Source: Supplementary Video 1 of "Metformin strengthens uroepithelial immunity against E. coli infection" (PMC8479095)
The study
The authors treat cultured human bladder epithelial cells with the antidiabetic drug metformin and test its effects on their innate defences against uropathogenic E. coli, including a possible role for the cation channel TRPA1 and the AMPK pathway.

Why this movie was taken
It is one of four calcium-imaging movies testing how metformin and drugs acting on TRPA1 affect calcium in these cells. TERT-NHUC cells (telomerase-immortalised human uroepithelial cells) are loaded with Fluo-4 AM (green), a calcium indicator dye that is brighter when calcium rises. Metformin (4 mM) is added to the dish during imaging, followed later by the calcium ionophore ionomycin (1 µM, "Iono") with metformin still present; labels in the frames mark the treatments. Single panel, confocal microscope, 63x oil objective, one frame every 1.56 s; the printed clock runs from 0 to 447.72 s. Playback is 20 frames per second. No scale bar is given.

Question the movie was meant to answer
Does the calcium signal in these cells change after metformin is added, and how does it compare with the signal after ionomycin?

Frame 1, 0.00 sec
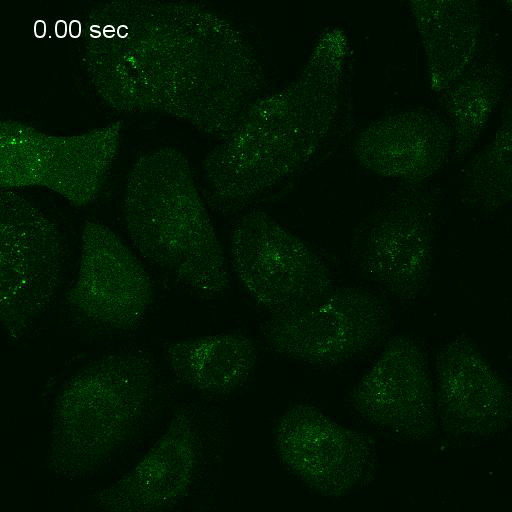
These are human bladder epithelial cells, immortalised with telomerase, growing as a sparse monolayer of spread, polygonal to elongated cells with gaps between many of them, so they have not formed the sealed, layered barrier of a bladder lining. Epithelial cells generally hold free cytosolic calcium near 100 nM, against millimolar levels outside, by pumping it out across the plasma membrane and into the ER. Opening a membrane channel such as TRPA1, or releasing the ER store, would raise it within seconds, and Fluo-4 would brighten. The experiment asks whether metformin does this. Ionomycin, which carries calcium across membranes without needing a channel, then shows how strongly the loaded dye can respond.

No treatment is marked yet, and the cells appear to be at rest: Fluo-4 is dim and diffuse through nearly every cell body, with no cell flaring. Small bright specks, often clustered around the presumed nucleus, are probably dye trapped in vesicles or other organelles rather than local calcium release, though one frame cannot settle that. One cell is evenly brighter than its neighbours. It may have higher resting calcium, but Fluo-4 is not ratiometric, so greater dye loading or thickness would look the same. Each cell's change from its own baseline is therefore what matters.

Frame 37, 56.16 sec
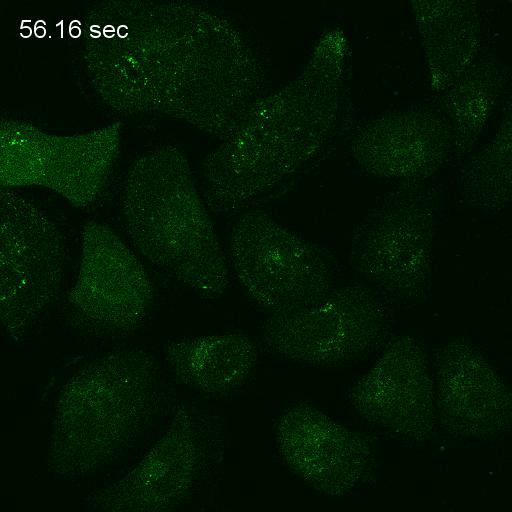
Most cells stay at rest through this first, still unlabelled minute, so calcium leaking into the cytosol is probably being matched by the pumps that return it to the ER or expel it. No cell flares and no wave passes between neighbours. Two cells do drift upward before any drug: the already bright cell gains roughly a tenth within the first half minute and then levels, and the cell below it climbs by about 13% and is still rising. Both changes exceed the flicker between frames. They may be slow drifts in resting calcium, but continued unmasking of the dye ester or a small change in cell height or focus would look the same. The other cells stay within a few per cent and Fluo-4 does not fade noticeably, so the baseline is usable if a drift of this size is not mistaken for a drug response.

The bright specks mostly persist in the same perinuclear clusters. Local calcium puffs typically last less than a second or so, so this strengthens the case for dye held in organelles. The brighter cell remains bright, so it was not caught at the peak of a brief calcium spike; heavier dye loading or steadily higher calcium both remain possible.

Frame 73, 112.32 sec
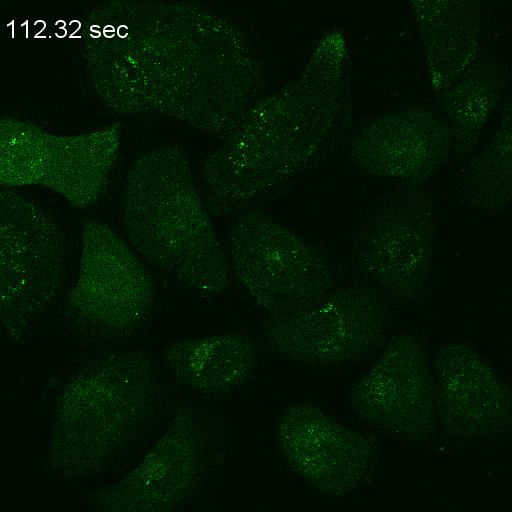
The cells remain close to rest, nearly two minutes in and with no treatment label yet. Calcium entry, ER leak and pumping appear balanced in most of them: Fluo-4 holds within a few per cent of its earlier level, and no signal spreads between neighbours. The brightest cell has levelled off rather than dimmed. The cell below it gains about another 6% and is now flattening, so its slow untreated rise amounts to about a fifth since the start. Calcium may have risen slightly in that cell, but dye unmasking or a change in cell shape or focus cannot be separated from it. With no spike or wave in nearly two minutes, these cells do not readily signal spontaneously here, so a steep rise after metformin could be attributed to the treatment, whereas a slow one-cell drift could not.

Most perinuclear specks keep their places, while a few in the elongated cell seem to have shifted or appeared along the cell body. Small dye-containing vesicles moving through the cytoplasm or across the focal plane would probably do this, which fits the trapped-dye reading better than calcium release at fixed sites.

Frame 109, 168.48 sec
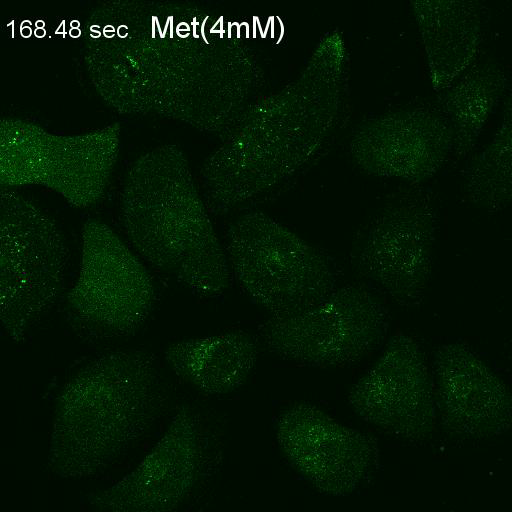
Metformin is now in the dish, its label having appeared between about 150 and 159 s, but the cells still hold calcium at rest. Fluo-4 stays at its earlier level in every cell after roughly 10 to 19 s of labelled exposure, and the brightest cell and its neighbours vary no more than they did before the drug. No large, immediate calcium entry or store release has followed the addition.

That does not yet rule out a response. The drug may still be mixing down to the cells. Metformin is also a hydrophilic cation that generally enters cells through organic cation transporters, and its mitochondrial and AMPK effects usually take many minutes or longer. Directly opening TRPA1 at the surface would probably act faster, within seconds to tens of seconds of the drug arriving, so the next minute is the more telling test. Metformin is excreted unchanged, so millimolar levels are more plausible in urine than in blood.

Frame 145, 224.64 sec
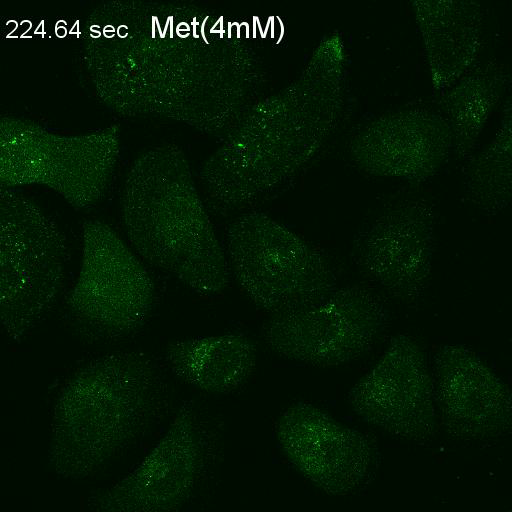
Most cells are still holding cytosolic calcium near its resting level about 70 s after the metformin label appeared: Fluo-4 stays within about 3% of its earlier level, with no rise that stands out and no wave between neighbours. The brightest cell is the exception, in the opposite direction. Across the cytoplasm of its body, Fluo-4 sinks steadily to about a fifth below its pre-drug level, above background, while the region around its perinuclear specks loses less. Bleaching or a field-wide focus change should also have dimmed its neighbours, so the change probably belongs to this cell. Calcium may be falling as extrusion outpaces entry, but dye leaving the cell or the cell becoming thinner would look the same. The decline starts close to the time of the label, yet one cell cannot tie it to metformin.

This covers most of the window in which directly opened TRPA1 should have acted, so a large, fast calcium entry now looks less likely, provided the drug has reached the cells. The perinuclear specks do not brighten as a group either. TRPA1 is not excluded: channels may be few, the pumps may absorb a small influx, or calcium may rise only in a thin layer under the membrane. The flat signal still needs the ionomycin test.

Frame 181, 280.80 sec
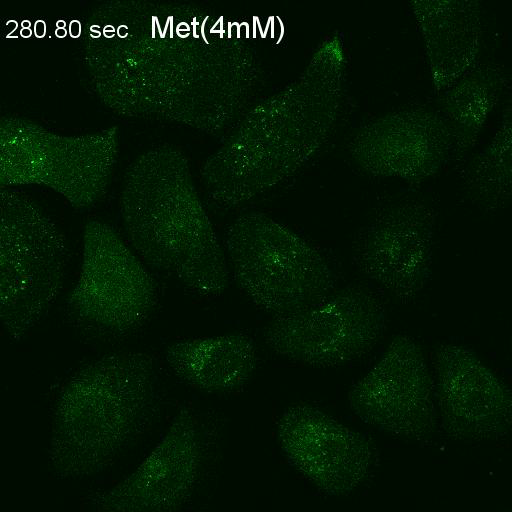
The cells have still not answered metformin with a marked calcium rise, about 126 s after its label appeared. In the brightest cell, the cytoplasmic Fluo-4 signal drops a little further and then levels at about a quarter below its pre-drug value, so this was a lasting change rather than flicker. It may reflect lower calcium, lost dye or a thinner cell, and no other cell shares it.

Most other cells creep the other way, typically by about 5% and at most about a tenth over their pre-drug level. So small and widely shared a climb could be a slight calcium increase, but it is no larger than some drifts before the drug, and a small focus change would also produce it. It argues against a moderate, sustained influx that outruns the pumps, and the time elapsed makes slow drug arrival a weaker explanation. A very small or submembrane entry could still be missed.

This does not speak against AMPK activation, which in other cells can follow a metformin-induced rise in AMP relative to ATP, without a calcium signal.

The perinuclear specks keep their general clusters, with only small rearrangements, as expected of dye-holding vesicles. Whether the dye can report a rise still awaits ionomycin.

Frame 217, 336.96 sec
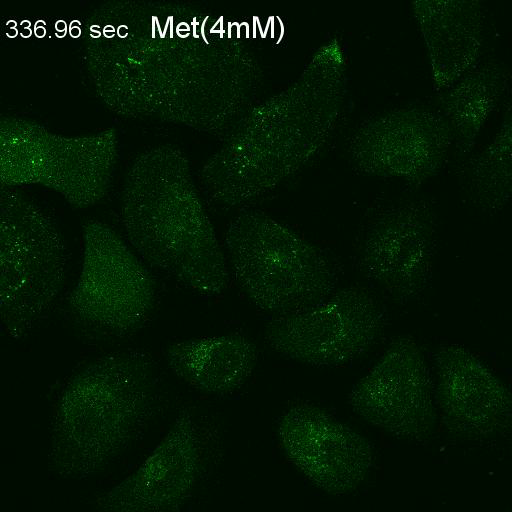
The cells still hold calcium near rest about three minutes (roughly 183 s) after the metformin label appeared. The slight shared climb stops at about 5% and begins to ease, and no signal spreads between neighbours. The brightest cell stays at its lowered level, its cytoplasm about a quarter below the pre-drug signal. Beside its perinuclear specks, Fluo-4 brightens by about an eighth for some 5 s, near 332 to 335 s, and falls back. This could be a small local calcium release or dye-rich organelles passing through the focal plane; it does not invade the rest of the cell.

The flat signal in most cells also says something about energy supply. The pumps that return calcium to the ER and expel it run on ATP, so if metformin has begun to slow mitochondrial respiration, which in other cells usually takes longer than this, the cells probably still make enough ATP, perhaps through glycolysis, to keep calcium low. A mild energy stress sufficient to activate AMPK could therefore go unseen here.

Specks near the nucleus of the large upper cell and in the cell at the left edge have regrouped slightly without the surrounding cytosol brightening, again fitting mobile, dye-holding vesicles.

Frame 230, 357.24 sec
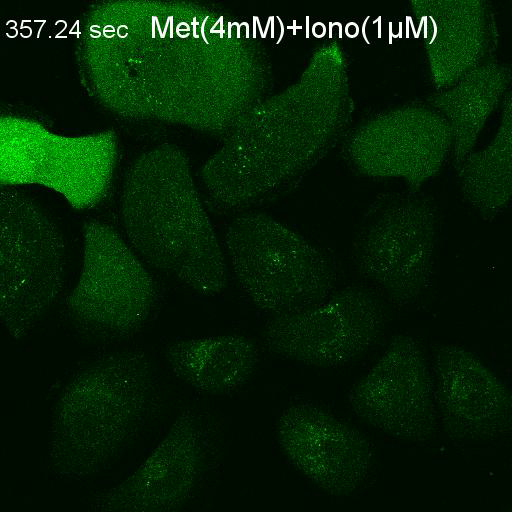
Ionomycin has now overwhelmed calcium control in some of the cells. Its label appeared between about 346 and 351 s, and within seconds Fluo-4 climbs steeply in the brightest cell, the large upper cell and several cells at the upper right, while the elongated cell between them and the cell below the brightest one rise less. The ionophore probably releases ER calcium and carries in outside calcium faster than the pumps can remove it. Fluo-4 brightens throughout the cell body, swamping many of the specks, as a cell-wide rise should.

Most lower cells remain near rest. Ionomycin may be reaching them later, or they may differ in store content, pumping or dye loading; nothing yet shows calcium passing from cell to cell.

The dye can therefore report a large rise in the responding cells, making their silence under metformin more meaningful. The brightest cell's strong response fits heavier dye loading, without proving it.

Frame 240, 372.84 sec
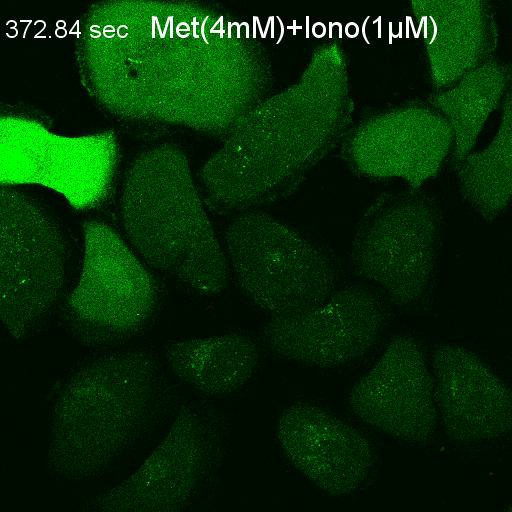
Ionomycin keeps pushing calcium up faster than the cells can clear it, and the rise is still building about 22 to 27 s after its label appeared. Fluo-4 climbs further in the large upper cell, the upper-right group and now clearly the cell below the brightest one, with no cell peaking and falling back. Emptying the ER alone usually gives a transient, so continued entry from outside is probably contributing, though this interval is short. The brightest cell is now close to the detector's limit, which would hide any plateau.

Several lower-right and central-right cells have begun a weaker, diffuse rise, so they were delayed or slower rather than unresponsive; the lower-left cells have barely changed. Their perinuclear specks also stand out less, perhaps because calcium is leaving dye-loaded organelles, although a slight focus shift could do the same.

Even this incomplete ionophore response already exceeds anything seen during about three minutes of metformin alone.

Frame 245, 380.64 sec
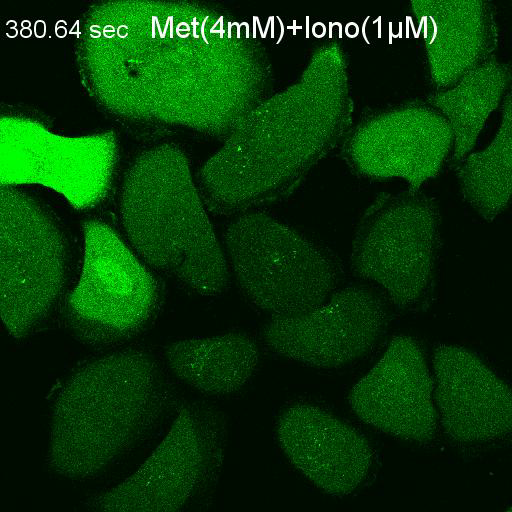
Ionomycin's calcium load has now spread to the cells that lagged, about 31 s after its label appeared. Fluo-4 climbs in the left-edge cell and begins to rise in the lower-left cells, while the lower-right pair strengthens. This favours delayed loading over true unresponsiveness. The order is also spatial: the upper cells began within about 3 to 5 s of the label, the cells below them some 6 to 11 s after it, and the lowest cells only after about 20 to 27 s. So regular a sweep across cells separated by gaps probably follows the ionophore as it spreads through the dish. A relayed calcium signal is less likely, since each cell rises as a whole and ionomycin acts on each separately, but the movie cannot exclude one.

The cell below the brightest one rises steadily and fastest, and an oval region inside it, presumably the nucleus, becomes brighter than the surrounding cytoplasm. Calcium probably follows the cytosolic rise through nuclear pores. The nucleus need not hold more free calcium, because it lacks dye-excluding organelles and Fluo-4 often fluoresces more strongly there.

Perinuclear specks fade further into the rising background, and some seem truly dimmer, so calcium loss from dye-loaded organelles remains possible alongside a focus shift.

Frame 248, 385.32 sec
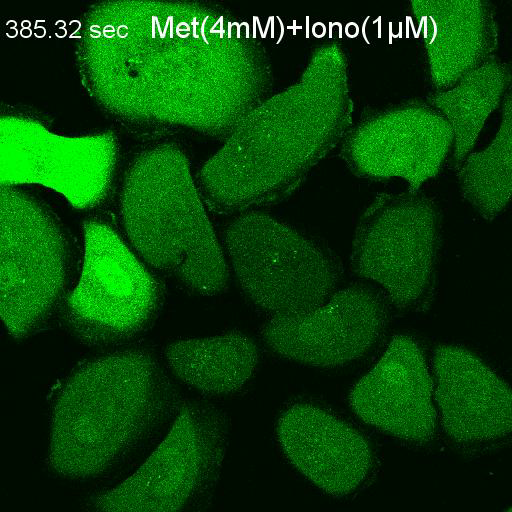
The cells are now at different stages of the same ionomycin response, about 36 s after its label appeared, but calcium is still climbing in all of those not at the detector's limit. Fluo-4 strengthens in the cell below the brightest one, the left-edge cell, the lower-left pair and the lower-right cells. The upper-right cells, which rose early, also keep brightening, including those at the right edge, although the dimmest right-edge cell gains least. Entry and release therefore still outrun removal even in the early responders. No cell yet shows the fall expected if a single emptying of the ER were being cleared, so continued entry from outside probably contributes.

A brighter oval, presumably the nucleus, now also emerges in a lower-right cell and a lower-left cell as their signals rise. Its recurrence supports calcium reaching the nucleus along with the cytosol, although Fluo-4's stronger nuclear fluorescence could still exaggerate the contrast. The lower-left cells clearly respond, so their earlier quiet was delay rather than an inability to respond.

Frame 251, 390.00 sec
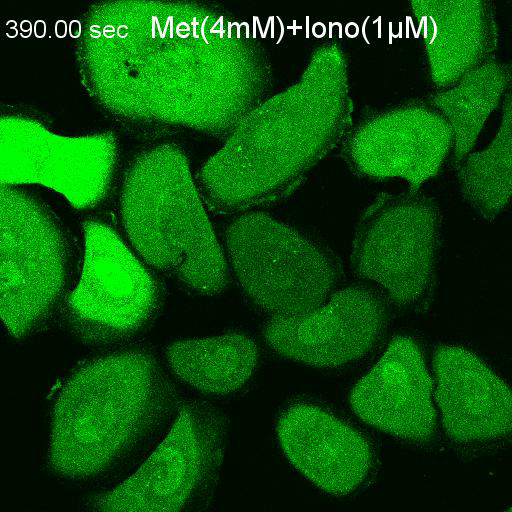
Ionomycin is raising calcium in every cell not already at the detector's limit, about 41 s after its label appeared. Fluo-4 climbs steadily in the left-edge cell, the lower-left pair and the lower cells, and the upper-right cells are still rising too, more slowly at the right edge. The elongated cell and its notched neighbour are catching up in two stages: a small early step soon after ionomycin, a slow stretch, and now a steep rise. Store release followed by larger entry from outside could give such a course, as could a growing ionophore dose; the movie does not separate them. The darkest central cell lags, though it too now brightens.

Presumed nuclei now brighten in the small lower-central cell and the curved cell above it as well, so the nuclear signal accompanies the rise in many cells rather than being peculiar to one. In the cell below the brightest one, the nucleus is near the detector's limit, hiding further increase.

Specks in the curved and small lower-central cells lose contrast although the cytosol around them is still well below the detector's limit, so swamping alone is unlikely. Those in the darkest central cell largely persist. Organelle calcium loss, vesicle movement or a focus shift could explain the fading.

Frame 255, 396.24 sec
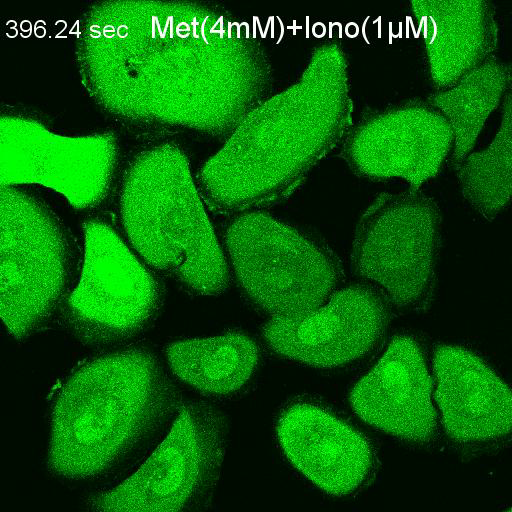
Ionomycin has now drawn in the slowest central cells, about 47 s after its label appeared, so the calcium load is still outrunning removal in nearly every cell. The darkest central cell finally climbs steeply and a faint nucleus emerges in it, while the curved cell, the small lower-central cell and the oval cell near the bottom brighten steadily. The elongated and notched cells also keep rising. The upper-right cells continue upward as well, and the central-right cell gains modestly, while the dimmest right-edge cell is slowing most. Entry and removal may therefore be nearing balance there first, at quite different signal levels from their neighbours.

In the curved and small cells, the presumed nucleus gains more signal than the cytoplasm around it, though both rise together. Calcium is probably equilibrating through the nuclear pores, with dye behaviour and the lack of dye-excluding organelles exaggerating the difference; a truly higher nuclear calcium level cannot be read from this.

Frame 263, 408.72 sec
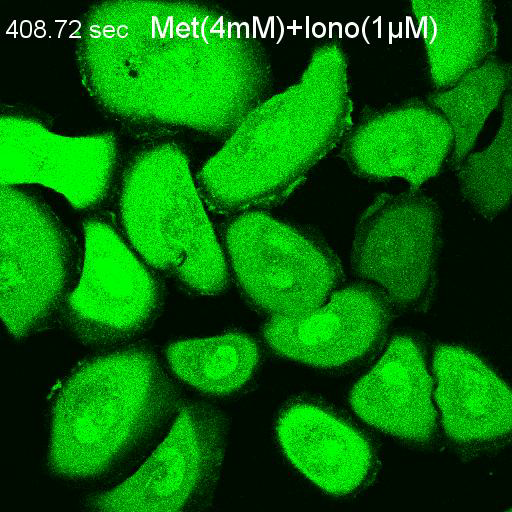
Ionomycin still drives calcium upward in the later cells about 59 s after its label appeared. The slow central cell, until recently the darkest of its group, shows the clearest change: its cytoplasm and presumed nucleus brighten steadily together. The elongated, notched, curved and small lower-central cells also keep climbing, as does the oval cell near the bottom. A steady climb without a fall fits continuing entry that outpaces the pumps, rather than a single emptying of the ER.

The early responders are closer to a plateau but have not turned down. The upper-right cells still brighten, more gently than before, and the right-edge and central-right cells gain only a little, so pumping there may now almost match entry. Saturation of the dye could also flatten the brighter cells, but is a less obvious explanation for the dim ones.

The cells keep their outlines, with no obvious rounding or blebbing, and most still hold bright dye. About a minute of calcium load has therefore not visibly ruptured them, supporting a calcium response over gross membrane failure.

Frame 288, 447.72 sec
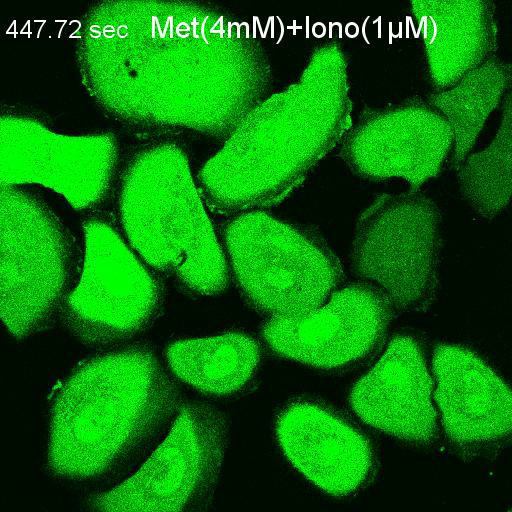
The cells are settling onto a high calcium plateau about 98 s after the ionomycin label appeared. The slow central cell, the curved cell and the small lower-central cell still brighten, but the climb is gentler, so pumping is probably approaching balance with continued entry. In the curved and small cells the cytoplasm gains on the presumed nucleus, softening the contrast between them, as expected if both compartments share the load and the brighter nuclear signal nears its limit. The right-edge and central-right cells levelled near 412 s; the dimmest right-edge cell then drifts down by several per cent, through calcium removal or dye loss, and the other two barely. They look dim largely because they began dim: their Fluo-4 has still risen about six- to ninefold. Cell outlines remain intact.

Ionomycin thus raised Fluo-4 strongly in all the cells, roughly six- to sixteenfold, whereas about three minutes of metformin alone brought changes of only a few per cent in most, and a one-quarter fall in the cytoplasm of the brightest cell. That argues against metformin acting as a strong, fast TRPA1 opener here. Whether it restrains TRPA1 cannot be judged without a TRPA1 activator, and small or slower calcium changes, or AMPK activation, remain possible.

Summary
Resting epithelial cells keep cytosolic calcium low by pumping it into the ER and out across the plasma membrane, and Fluo-4 brightens when entry or release outruns those pumps. Before treatment most cells were steady, though the brightest cell and especially the one below it drifted upward. After the metformin label appeared (154.44 s), no cell gave a marked rise and no wave passed between neighbours. Most crept up by about 5% by 280 to 300 s, while the cytoplasm of the brightest cell lost about a quarter of its signal by about 255 s and stayed there.

Ionomycin, labelled from 349.44 s, broke the balance within about 3 s. The upper cells began first and the lowest about 20 s later. By 390.00 s every cell was rising or at the detector's limit, and the slowest central cell climbed steeply by 396.24 s. Calcium probably left the ER and entered from outside, reaching the nuclei as well. By 447.72 s the cells were near a plateau, about six to sixteen times their starting signal. Cell outlines stayed intact.

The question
Metformin produced no marked calcium rise, whereas ionomycin raised Fluo-4 strongly in all the cells. The movie answers this clearly for a large or sustained rise within about three minutes. Compare 112.32 and 280.80 s with 357.24, 390.00 and 447.72 s. Saturated cells mean the ionomycin response is, if anything, underestimated. In the companion AITC movie, the TRPA1 activator at 300 µM brightened mainly perinuclear puncta, starting within about 15 s; metformin had no such effect here, so it did not resemble strong TRPA1 activation in either cytosol or specks.

It answers only partly for small, submembrane or later changes, since a climb of a few per cent cannot be separated from focus drift. It also cannot show whether metformin inhibits TRPA1, which needs an activator, as in the companion movie with metformin pretreatment and AITC, or whether it alters the ionomycin response, because there is no ionomycin-alone comparison.

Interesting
First, the brightest cell dimmed in its cytoplasm from about the time metformin was added, while its perinuclear region lost less and its neighbours did not dim. Bleaching or a field-wide focus change is therefore unlikely; lower calcium, dye loss or thinning of the cell remain possible. One cell cannot link it to the drug. A ratiometric dye, more cells and a vehicle addition would test it.

Second, the ionomycin response swept across the field over about 20 s. Spread of the ionophore through the dish is the likely cause, though cell differences added to it, and a calcium relay is not excluded. The right-edge and central-right cells ended dim mainly because they began dim, so their response was not necessarily weak. Fast uniform perfusion and a ratiometric dye would separate these.

Third, presumed nuclei became brighter than the cytoplasm in many cells, and many perinuclear specks lost contrast after ionomycin. Calcium probably equilibrates through nuclear pores, but Fluo-4's behaviour there makes a truly higher nuclear level doubtful. The specks may be losing calcium from dye-loaded organelles, with low to moderate confidence, since swamping, vesicle movement and focus shift compete. Calibrated sensors targeted to nucleus, cytosol and organelles, with z-stacks, would test both.

